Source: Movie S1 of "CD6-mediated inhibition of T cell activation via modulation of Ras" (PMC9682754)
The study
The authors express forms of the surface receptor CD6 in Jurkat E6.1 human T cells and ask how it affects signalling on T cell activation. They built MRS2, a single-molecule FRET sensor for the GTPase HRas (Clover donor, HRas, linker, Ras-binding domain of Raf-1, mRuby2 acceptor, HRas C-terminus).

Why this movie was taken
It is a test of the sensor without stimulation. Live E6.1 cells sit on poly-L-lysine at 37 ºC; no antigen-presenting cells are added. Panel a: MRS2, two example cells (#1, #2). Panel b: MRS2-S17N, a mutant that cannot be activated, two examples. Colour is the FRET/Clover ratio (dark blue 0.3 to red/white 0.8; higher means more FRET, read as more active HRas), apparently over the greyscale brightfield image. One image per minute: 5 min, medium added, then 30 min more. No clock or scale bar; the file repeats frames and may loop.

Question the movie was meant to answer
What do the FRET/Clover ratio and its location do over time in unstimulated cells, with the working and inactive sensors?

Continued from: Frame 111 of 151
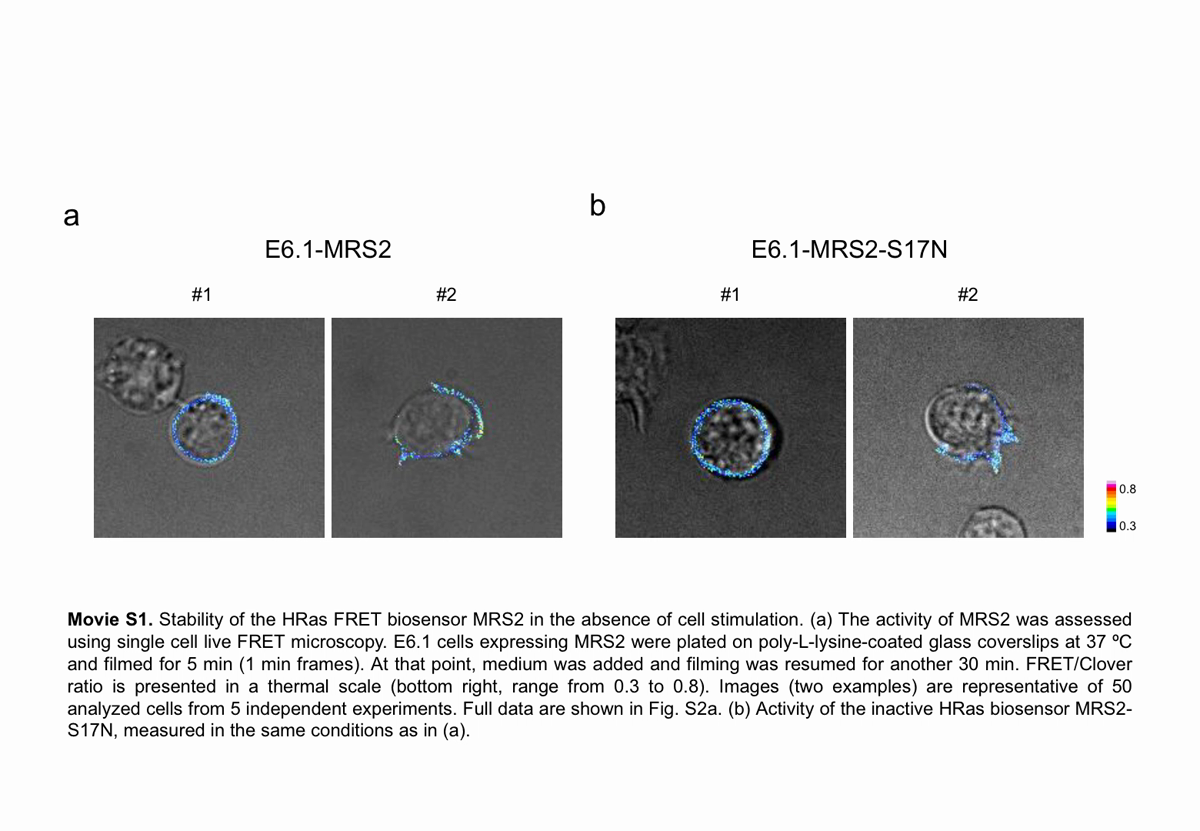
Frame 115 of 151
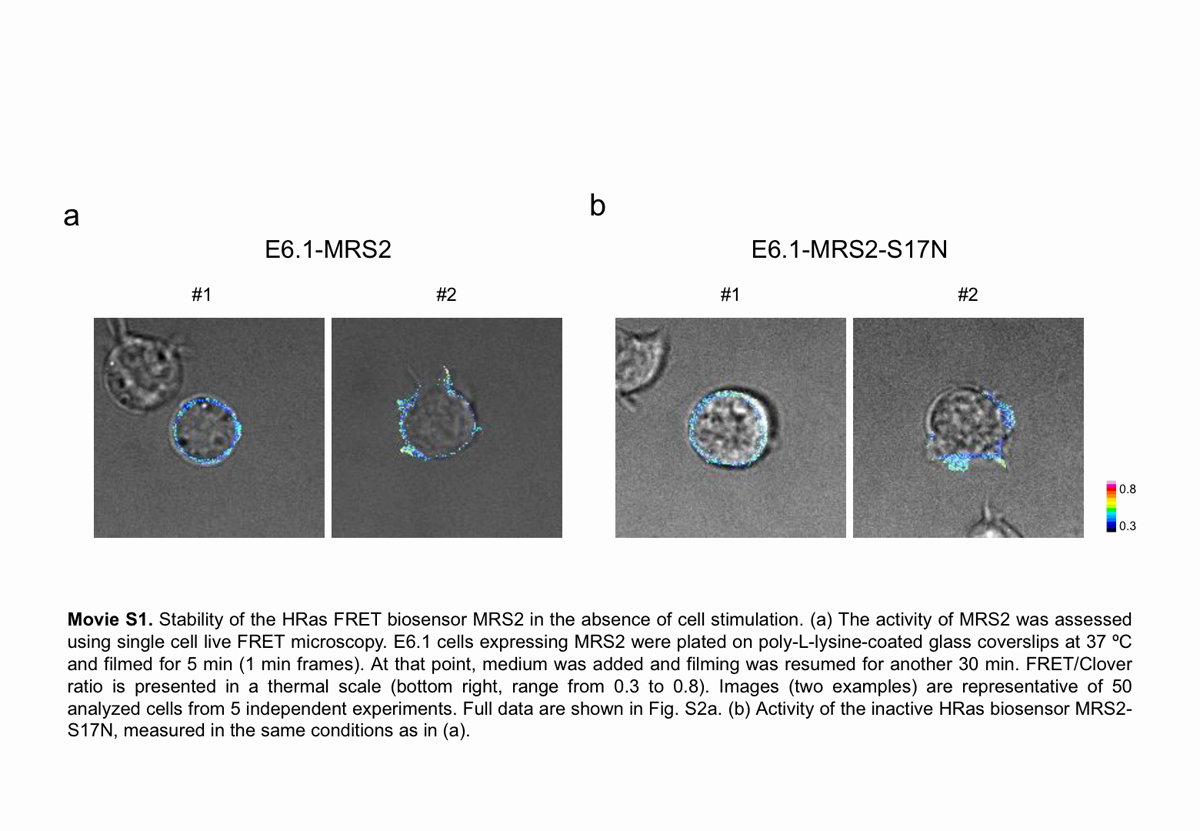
The T cells rebuild their protrusions again, and the inactive sensor now shows clearly raised ratios of its own. S17N #2 has turned its spikes into a low-ratio ruffle on one flank, a compact, fairly evenly raised tuft beneath the cell, and a short spike reaching about mid-scale or slightly above. Because this HRas cannot be activated, protrusions of one cell can differ in ratio without any difference in HRas-GTP, probably through membrane thickness or movement between exposures. That accounts for values near 0.5, as in most MRS2 #2 protrusions. It does not fully match the large MRS2 #2 ruffle of the last interval: only a few percent of the mutant's protrusion exceeds mid-scale, against over a third there. Brief local activation in that ruffle is therefore neither confirmed nor removed.

MRS2 #2 has taken down its long curved sheet and raised spikes and tufts on several sides, with the highest values in a small clump and at one spike's tip; the edge the sheet left is mostly low. S17N #1 has a slightly paler rim, partly over brighter brightfield. MRS2 #1 stays low with a small bump, its neighbour now slightly apart.

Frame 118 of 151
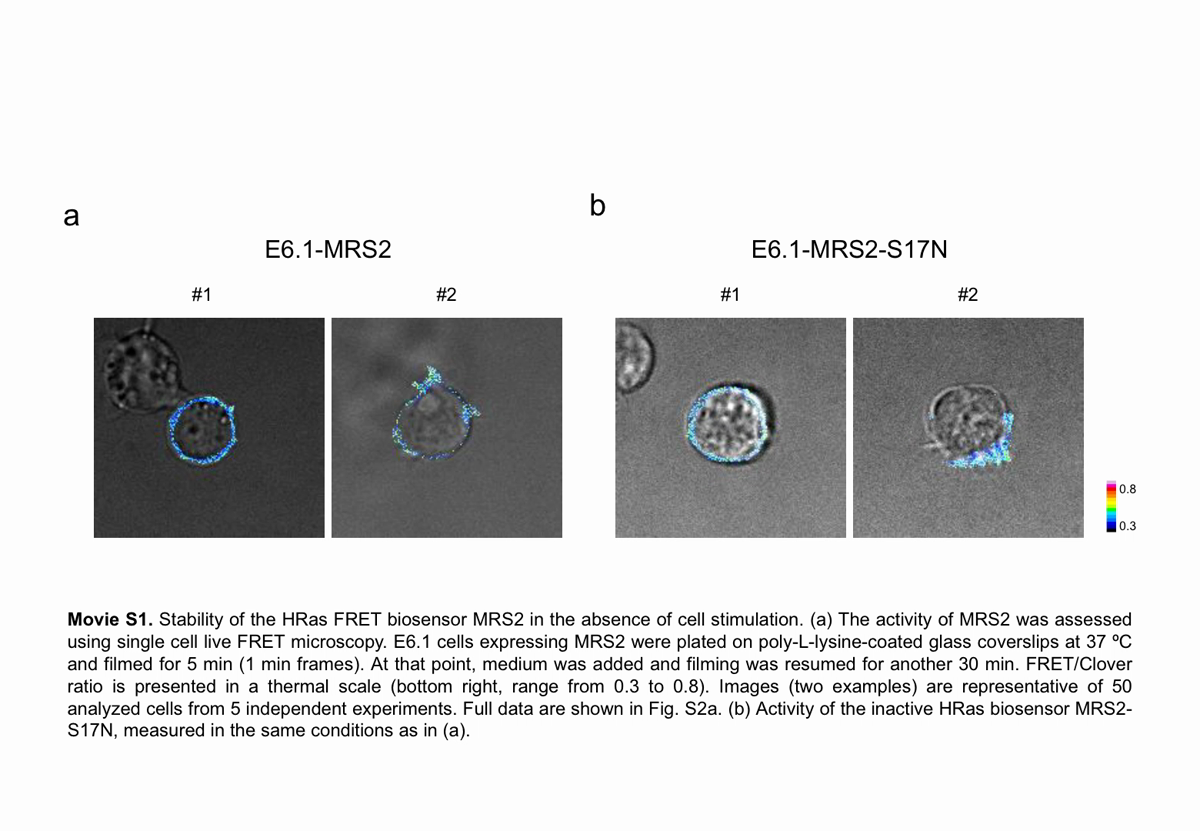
The T cells consolidate scattered protrusions into fewer sites, and HRas-GTP still shows no lasting rise. MRS2 #2 has taken down its side spikes and the small clump that read highest at frame 115. It now narrows toward a forked ruffle at one end, with a smaller tuft on an adjoining flank. The raised values largely left the old clump with the protrusion, and the new ruffle mixes low with moderately raised speckles. A pulse tied to actin assembly remains possible, but nothing outlasts the membrane shape.

S17N #2 has replaced its separate tufts with one broad, jagged ruffle, and the raised values now extend through much of it rather than sitting in one tuft. That ruffle averages about 0.5, and the cell as a whole reads about 0.46, its highest so far and level with MRS2 #2. A cell whose sensor cannot load GTP can therefore read as high, on average, as the ruffling MRS2 cell, and its ratio changes with protrusion shape within a minute or so.

The neighbour of MRS2 #1 now appears to touch it through a short process. The rim there stays low, while small points form on the side away from the contact, which again argues against contact-driven Ras activation. S17N #1 stays round and essentially unchanged.

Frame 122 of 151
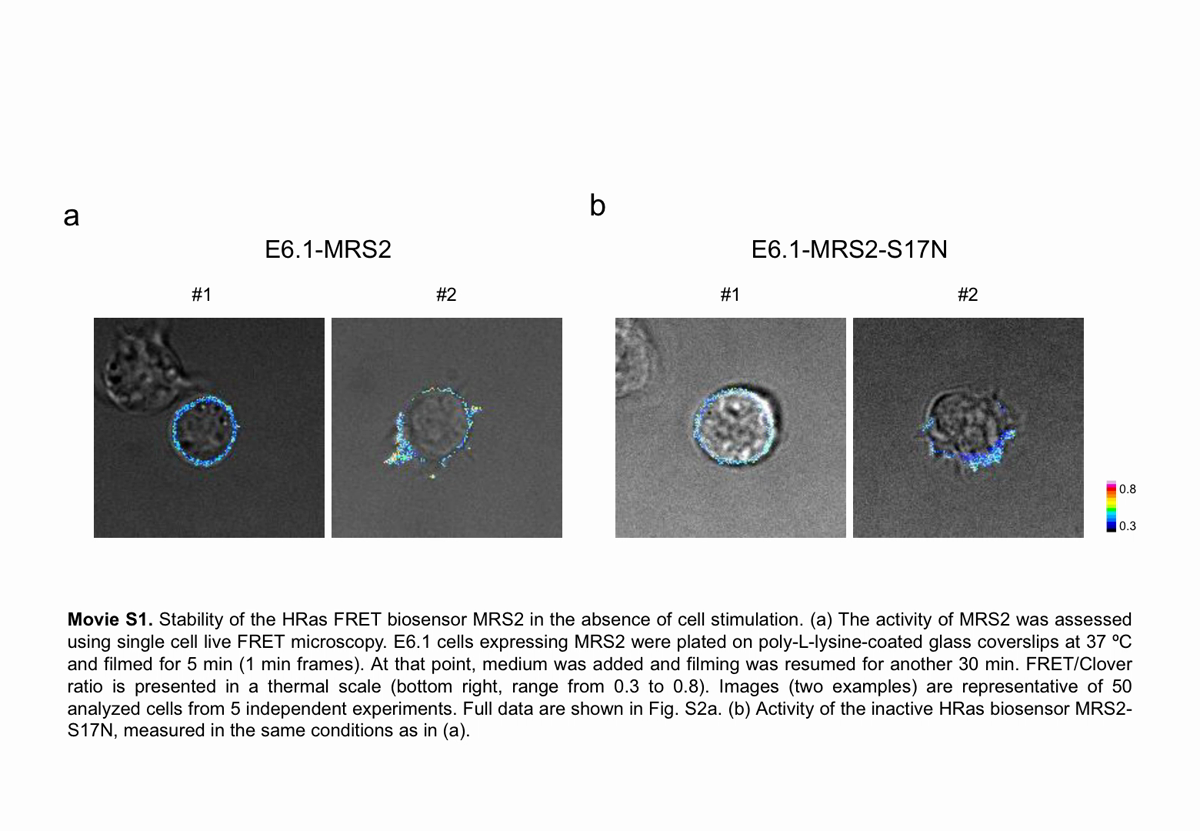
The T cells shift their protrusions again, with HRas-GTP still low in most of the sampled membrane. MRS2 #2 has dismantled its forked ruffle and built a pointed one on roughly the opposite side, while the small tuft on its flank persists in sharper form. Speckles at or above mid-scale now sit in the new ruffle, mixed with low ones, and the abandoned end is thin and mostly low.

S17N #2 has condensed its jagged ruffle into a clump with smaller tufts to either side. The clump's dense inner part now reads lower than before, and the raised speckles lie mainly at its outer tips. That gradient, without any HRas activation, fits membrane thickness and signal strength setting the ratio. The MRS2 #2 ruffle does read higher than this clump, so a brief local HRas-GTP pool there stays possible but unproven.

MRS2 #1 has resorbed its points and stays low beside its close neighbour. S17N #1 remains round, its rim little changed.

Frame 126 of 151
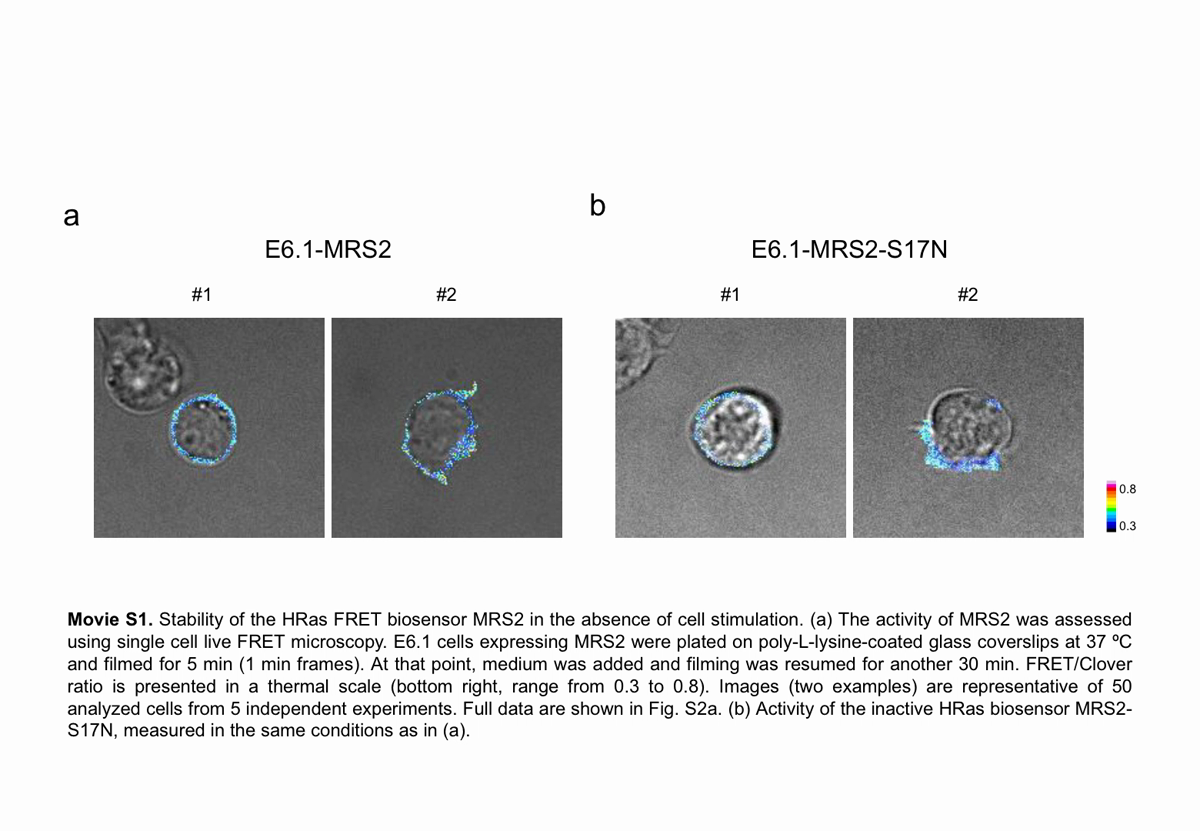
The T cells redistribute their protrusions once more, and HRas-GTP still shows no specific rise. MRS2 #2 has taken down its pointed ruffle completely, leaving a nearly smooth, mostly low edge, and now carries two pointed protrusions and a compact tuft on the rest of its margin. Speckles near or above mid-scale went with the old ruffle. The new sites are milder, low at their bases and raised toward their tips.

S17N #2 shows a similar gradient: its clump has spread into a broad ruffle, low next to the cell body and somewhat higher along the outer margin. Because the inactive HRas gives the same base-to-tip pattern, thinning membrane and weaker signal probably explain the gradient in both. The frame 122 ruffle of MRS2 #2 rose higher than that, so it remains unexplained rather than dismissed.

MRS2 #1 forms a small bump, and its rim is paler all round, not only at the side facing its neighbour. This is the end of a slow creep from about 0.41 in the first minutes to about 0.46 now. S17N #1 and S17N #2 have crept up by about 0.02 to 0.03 over the same time, so much of it is probably fading or instrument drift shared by both sensors. S17N #1 stays round and low.

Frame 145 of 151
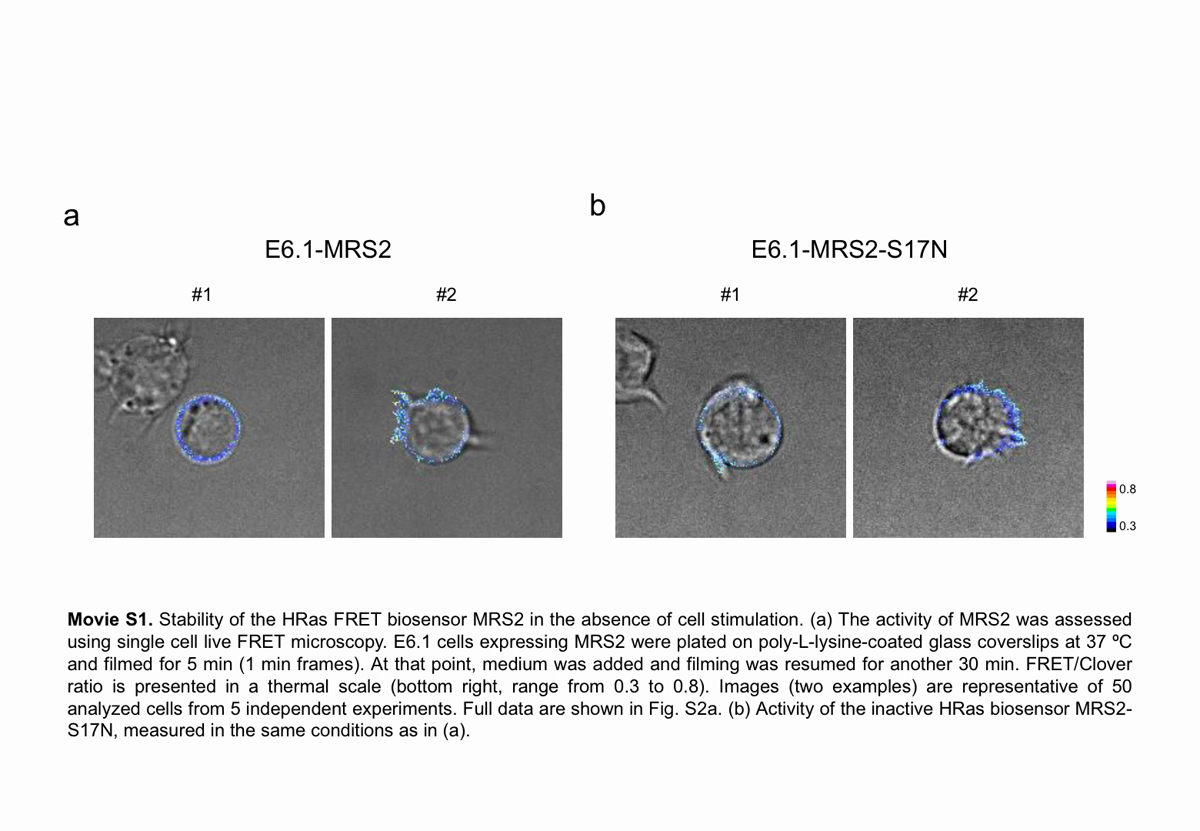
The T cells cycle protrusions until the film ends, without HRas-GTP building up in any sensor-specific way. MRS2 #2 resorbs its points, gathers a low ruffle on one flank, then stretches out with spikes on several sides. S17N #2 shifts its ruffle around the edge, briefly raising a spike to about mid-scale or above, then carries small tufts and a pale sheet with almost no ratio signal.

The current state is the first image again: all four cells return at once to their opening shapes, and S17N #1 regains its short process. The file has looped, so this is not cell behaviour.

The restart lets early and late cells be compared. The rim of MRS2 #1 begins near 0.40 and ends near 0.46. Both S17N cells also rise, by about 0.03 between the first six and the last twelve images, although their HRas cannot be activated. Fading of the fluorescent proteins, which leaves noise and background a larger share of the ratio, is therefore likelier than HRas activation for most of the drift; a small real rise in MRS2 #1 cannot be separated from it. In the last image before the loop, S17N #1 abruptly lost nearly all its mapped signal and S17N #2 most of its own, which fits loss of focus better than gradual fading.

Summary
HRas cycles between GDP and GTP. In T cells, receptor-recruited exchange factors load GTP and GAPs favour hydrolysis. MRS2 should report GTP loading when its Raf-1 domain binds its HRas, raising FRET; S17N gives the floor without activation. With no antigen-presenting cell, both sensors stay in the lower part of the scale, with cell averages of about 0.40 to 0.48.

The cells themselves are not still. MRS2 #2 repeatedly dismantles and rebuilds ruffles, spikes and sheets (frames 12–141), probably by actin assembly. S17N #2 does the same, usually on one flank. S17N #1 makes processes and a fan (to frame 54), loses its last tuft by 111 and stays round. MRS2 #1 remains round with brief bumps, even when a neighbour touches it (frame 65). Raised ratios come and go with protrusions in both sensors.

The file holds 36 one-minute images: frames 1–11 show the first, later ones last three or four frames each, and frame 145 restarts the loop. Medium was probably added just before frame 27, the sixth image.

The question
The movie answers partly. The ratio shows no step at medium addition (frames 24–31), changing by about 0.01 in each cell at frame 27. It then drifts slowly upward: MRS2 #1 from about 0.41 in the first six images to 0.45 in the last twelve, S17N #1 from 0.43 to 0.455, S17N #2 from 0.41 to 0.44. The mutant shares the drift, so most of it is probably fading or background rather than HRas activation. MRS2 #1 never stays clearly above S17N #1, which fits little basal HRas-GTP; its one sharp rise (39) covered the whole rim and lasted a single image. The mapped signal stays at the cell edge, and raised values shift with protrusions (MRS2 #2 at 20, 62, 99 and 122; S17N #2 at 115 and 118).

It cannot exclude brief local activation in MRS2 #2. About 10% of its protrusion area exceeds mid-scale on average, and 39% at frame 99, against 1–2% in the mutants. That cell also has the noisiest ratio. Without stimulation, this movie does not show that the sensor can respond; in the companion movie with antigen-loaded partner cells, MRS2 cells rise to averages of about 0.5–0.6.

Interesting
1. Both MRS2 #2 and S17N #2 ruffle persistently without antigen. Jurkat cells lack PTEN and SHIP1, with constitutive PI3K signalling (PMC5941560), so excess PIP3 may drive Rac and actin. Ras S17N can block endogenous Ras by competing for its exchange factors (PMC3441633), so ruffling may not need Ras. The ruffling is certain, the cause a guess. Inhibit PI3K or restore PTEN, and image F-actin and PIP3.

2. Protrusion edges and tips often read higher than their bases, even with inactive HRas. In other cells, low signal and small volume at the edge create false ratio gradients (PMC8418531), and movement between exposures could add to this. The excess in MRS2 #2 (62, 99, 122) is not matched by the mutant, so a small, brief HRas-GTP contribution is possible. Use simultaneous two-channel or lifetime imaging, with a Raf-binding-dead sensor and a membrane dye.

3. The neighbour touches MRS2 #1 and separates without a visible ratio change (65–69). Contact without antigen may be insufficient to activate HRas; confidence is low from one pair here, though companion-movie contacts with unloaded partner cells also stay low. Image many contacts faster, and block adhesion receptors.

